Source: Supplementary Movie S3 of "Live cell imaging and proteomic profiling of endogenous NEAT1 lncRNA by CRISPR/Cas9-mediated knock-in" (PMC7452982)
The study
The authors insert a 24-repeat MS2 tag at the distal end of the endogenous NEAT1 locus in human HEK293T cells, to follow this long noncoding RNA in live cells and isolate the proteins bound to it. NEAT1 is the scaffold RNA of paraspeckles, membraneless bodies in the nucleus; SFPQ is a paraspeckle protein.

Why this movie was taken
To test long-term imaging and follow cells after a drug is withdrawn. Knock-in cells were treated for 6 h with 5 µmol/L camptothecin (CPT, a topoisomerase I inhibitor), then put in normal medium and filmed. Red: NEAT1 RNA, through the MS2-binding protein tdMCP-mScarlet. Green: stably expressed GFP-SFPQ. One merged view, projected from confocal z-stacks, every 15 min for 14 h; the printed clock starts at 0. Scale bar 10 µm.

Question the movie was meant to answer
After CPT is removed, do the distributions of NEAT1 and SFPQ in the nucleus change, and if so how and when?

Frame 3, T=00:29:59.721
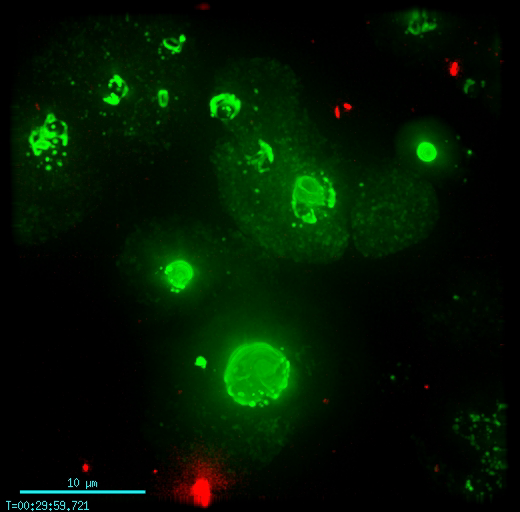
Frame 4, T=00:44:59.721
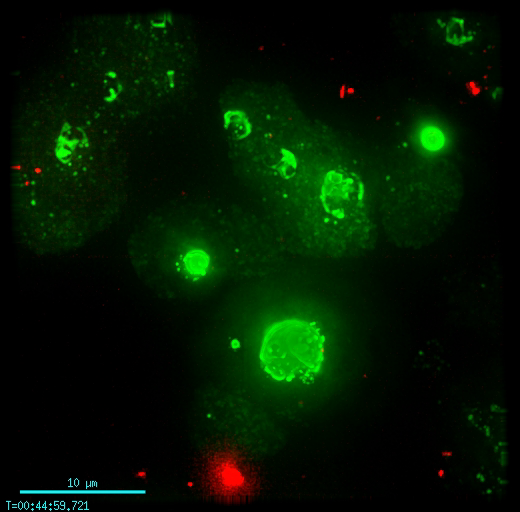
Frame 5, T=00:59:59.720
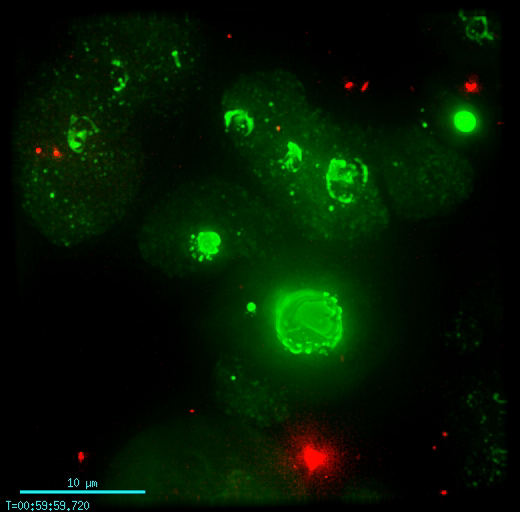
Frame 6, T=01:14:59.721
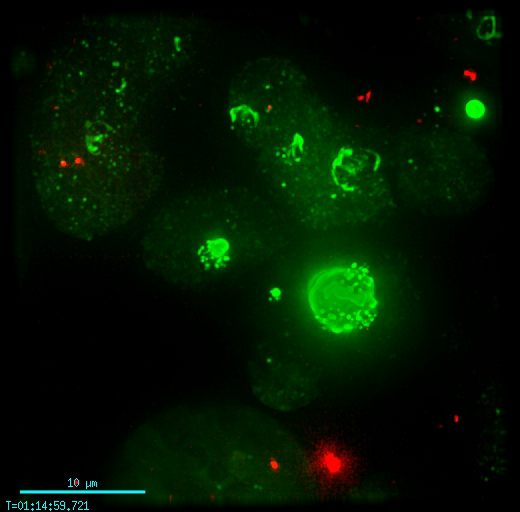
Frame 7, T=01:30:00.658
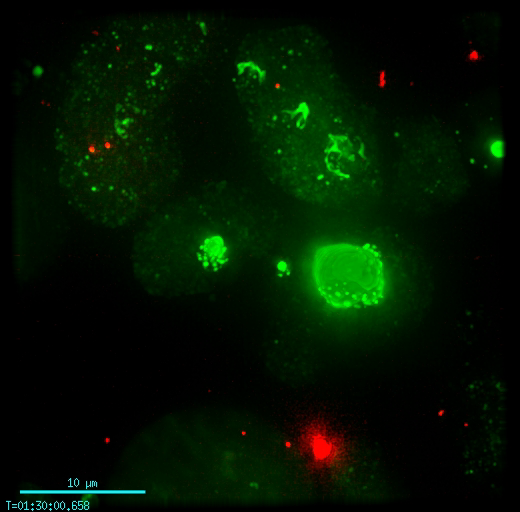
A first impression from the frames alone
SFPQ coat breaks into beads over a persistent round core before net loss, resembling dewetting. Frames show: a smooth film first beads at the right and lower margins (frames 3-6), then shows a scalloped edge with droplets beyond it (frames 8-10), then droplets across most of the face (frames 12-20), while the outline stays about 5-6 µm wide. The notes measured no net SFPQ loss until about 3 h and clear loss from about 4 h. Inference: loss of adhesion between a cohesive condensate and its core would give this order; simple dissolution should thin the film without an obligatory droplet stage. Fast cells pass through gapped shells, strands and arcs instead, so there may be two routes of disassembly, one film-to-droplet and one film-to-strand, depending on coat thickness or material state.

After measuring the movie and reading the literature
Nucleolar SFPQ coat turns to beads first
After camptothecin is withdrawn, the smooth SFPQ protein coat on the largest nucleolus-sized body in the movie turns into many small bright beads before most of its signal fades, but this was measured in one body and physical dewetting is not shown.

The tests that would show dewetting (3D mass balance, holes and rims, coarsening, fast imaging, fluidity) cannot be run on these maximum projections, so the proposed mechanism is untested.

Camptothecin drives the paraspeckle protein SFPQ onto nucleolus-sized bodies. The question is how that coat comes apart once the drug is removed. In the one body measured in detail, the largest, bright peaks rise from 17 to 49 by frame 15 while smooth film falls from 12.3 to 0.2 µm². Projected signal dips slightly in frames 2-3, then stays above its start until frame 19, so texture changes before most loss. The left limb stays smooth from frame 3 to 17 and is largely beaded by frame 19, while other sides bead earlier. This is one-sided, but not a steady front: film area rebounds at frames 7 and 11, and lower-limb beading comes and goes. The outline shrinks by about 15% by frame 21, so the core is only roughly persistent.

Generality is weak. A second body, left of centre, looks like the same sequence, but its peak and fragment measures do not confirm break-up. Of five initially smooth bodies by eye, two beaded and three became gapped shells or arcs, and 15 min sampling could miss a short bead stage.

Several measurements go against dewetting or leave it open. Beads are near the resolution limit with constant width and spacing, and levels around them stay near film level until frame 17. The beaded side is often brighter than the smooth side (1.4-1.6 times), but in other frames only 1.03-1.20.

The CPT-addition movie suggests something simpler: SFPQ bodies begin in pieces, coalesce, and some fragment again late without any described washout, although mid-treatment values overlap and late images are dim. The authors' fixed CPT and SN-38 cells are beaded or ring-like. The untreated movie shows no coat. I favour a dense layer returning to granules and then dissolving, at about 55%; dewetting is about 15%.

Fig 5C shows the same field with smooth and beaded stages, but the text reports only gradual exit and rejoining with NEAT1. The nearest opened paper reports reversible nucleolar relocation of FUS after camptothecin; reversible droplet and dotted-string textures are known for nucleolin and UBF with flavopiridol. What is left as new is a bead stage of SFPQ on its way out, measured in one body, within a search limited to open papers.

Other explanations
1. Dewetting of a cohesive film (about 15%). Tests needed: 3D mass balance, hole or rim formation, coarsening, fast imaging, FRAP, nucleolar marker. None can be run on these files. For: beading starts on one side; beads brighter than film; beaded-arc to left-arc mean ratio 1.4-1.6 in many frames. Against: that ratio is only 1.03-1.20 in frames 3-5, 9, 11 and 14 and below 1 from frame 21; levels around beads stay near film level until frame 17; no early coarsening. Gap darkness is ambiguous in a maximum projection.
2. Selective thinning that uncovers stable beads (about 20%; close to the best explanation). For: beads present early, fixed size and spacing. Against: film brightness does not fall before frame 14 (154-184) while peak count rises. Projection may hide thinning.
3. Change of view as the main cause (about 7%). For: film-area rebounds at frames 7 and 11 and fluctuating limb values show that view matters. Against: film never returns after frame 14; the left arc stays at one angle, which argues against in-plane rotation. Out-of-plane tilt is not excluded by this test.
4. Deconvolution or projection artefact (about 3%). Bead size is uncertain, but smooth and beaded zones coexist in one image.
Bleaching may add to late dimming but does not explain a one-sided texture change.

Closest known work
Nearest opened: PMC6391683 (passages). CPT sends FUS to nucleoli and caps, reversing after CPT removal as transcription recovers. Same drug and reversal; different protein and HeLa cells; no bead stage in the passages read.
PMC10723795 (passages): flavopiridol gives nucleolin droplets and UBF dotted strings, nucleoli re-forming 4-6 h after washout. Same kind of reversible texture; other proteins and drug, and beads there form on drug addition.
PMC11014278 (passages): SFPQ partner NONO goes to nucleoli after etoposide; cites Yasuhara 2022 (PMC9357099, not opened) on condensates induced by transcription inhibition.
PMC7452982 (source, passages): same movie, texture not described.
PMC1087244 (Shav-Tal 2005): could not be opened. PMC10203268 (abstract only): condensate dewetting on membranes.
Left as new: only the smooth-to-beaded stage of SFPQ on the way out, in one measured body and one seen by eye.

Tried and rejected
- Summed signal as SFPQ content: rejected, the movie is a deconvolved maximum projection.
- In-plane rotation as the full explanation: rejected by limb unwrapping; tilt and z-range remain partial contributors.
- Saturation: at most 81 saturated pixels in the body in printed frames, so not the source of smoothness.
- Steady front: dropped; limb and lower-arc values fluctuate.
- Numerical support from the left-of-centre body: not obtained; the by-eye sequence alone is kept.
- Two routes set by coat thickness: not testable; thickness is not measurable and sampling is 15 min.
- Fixed-threshold fragmentation in the CPT movie was sensitive to brightness, so a relative threshold was used.
- Failures: a check crashed; a check stopped after printing frame 46; tracking failed in frames 3-7 of a check and after frame 16 of a check.
- Literature searches gave no SFPQ coat break-up. All tool calls are spent, so no further test was run for this revision.

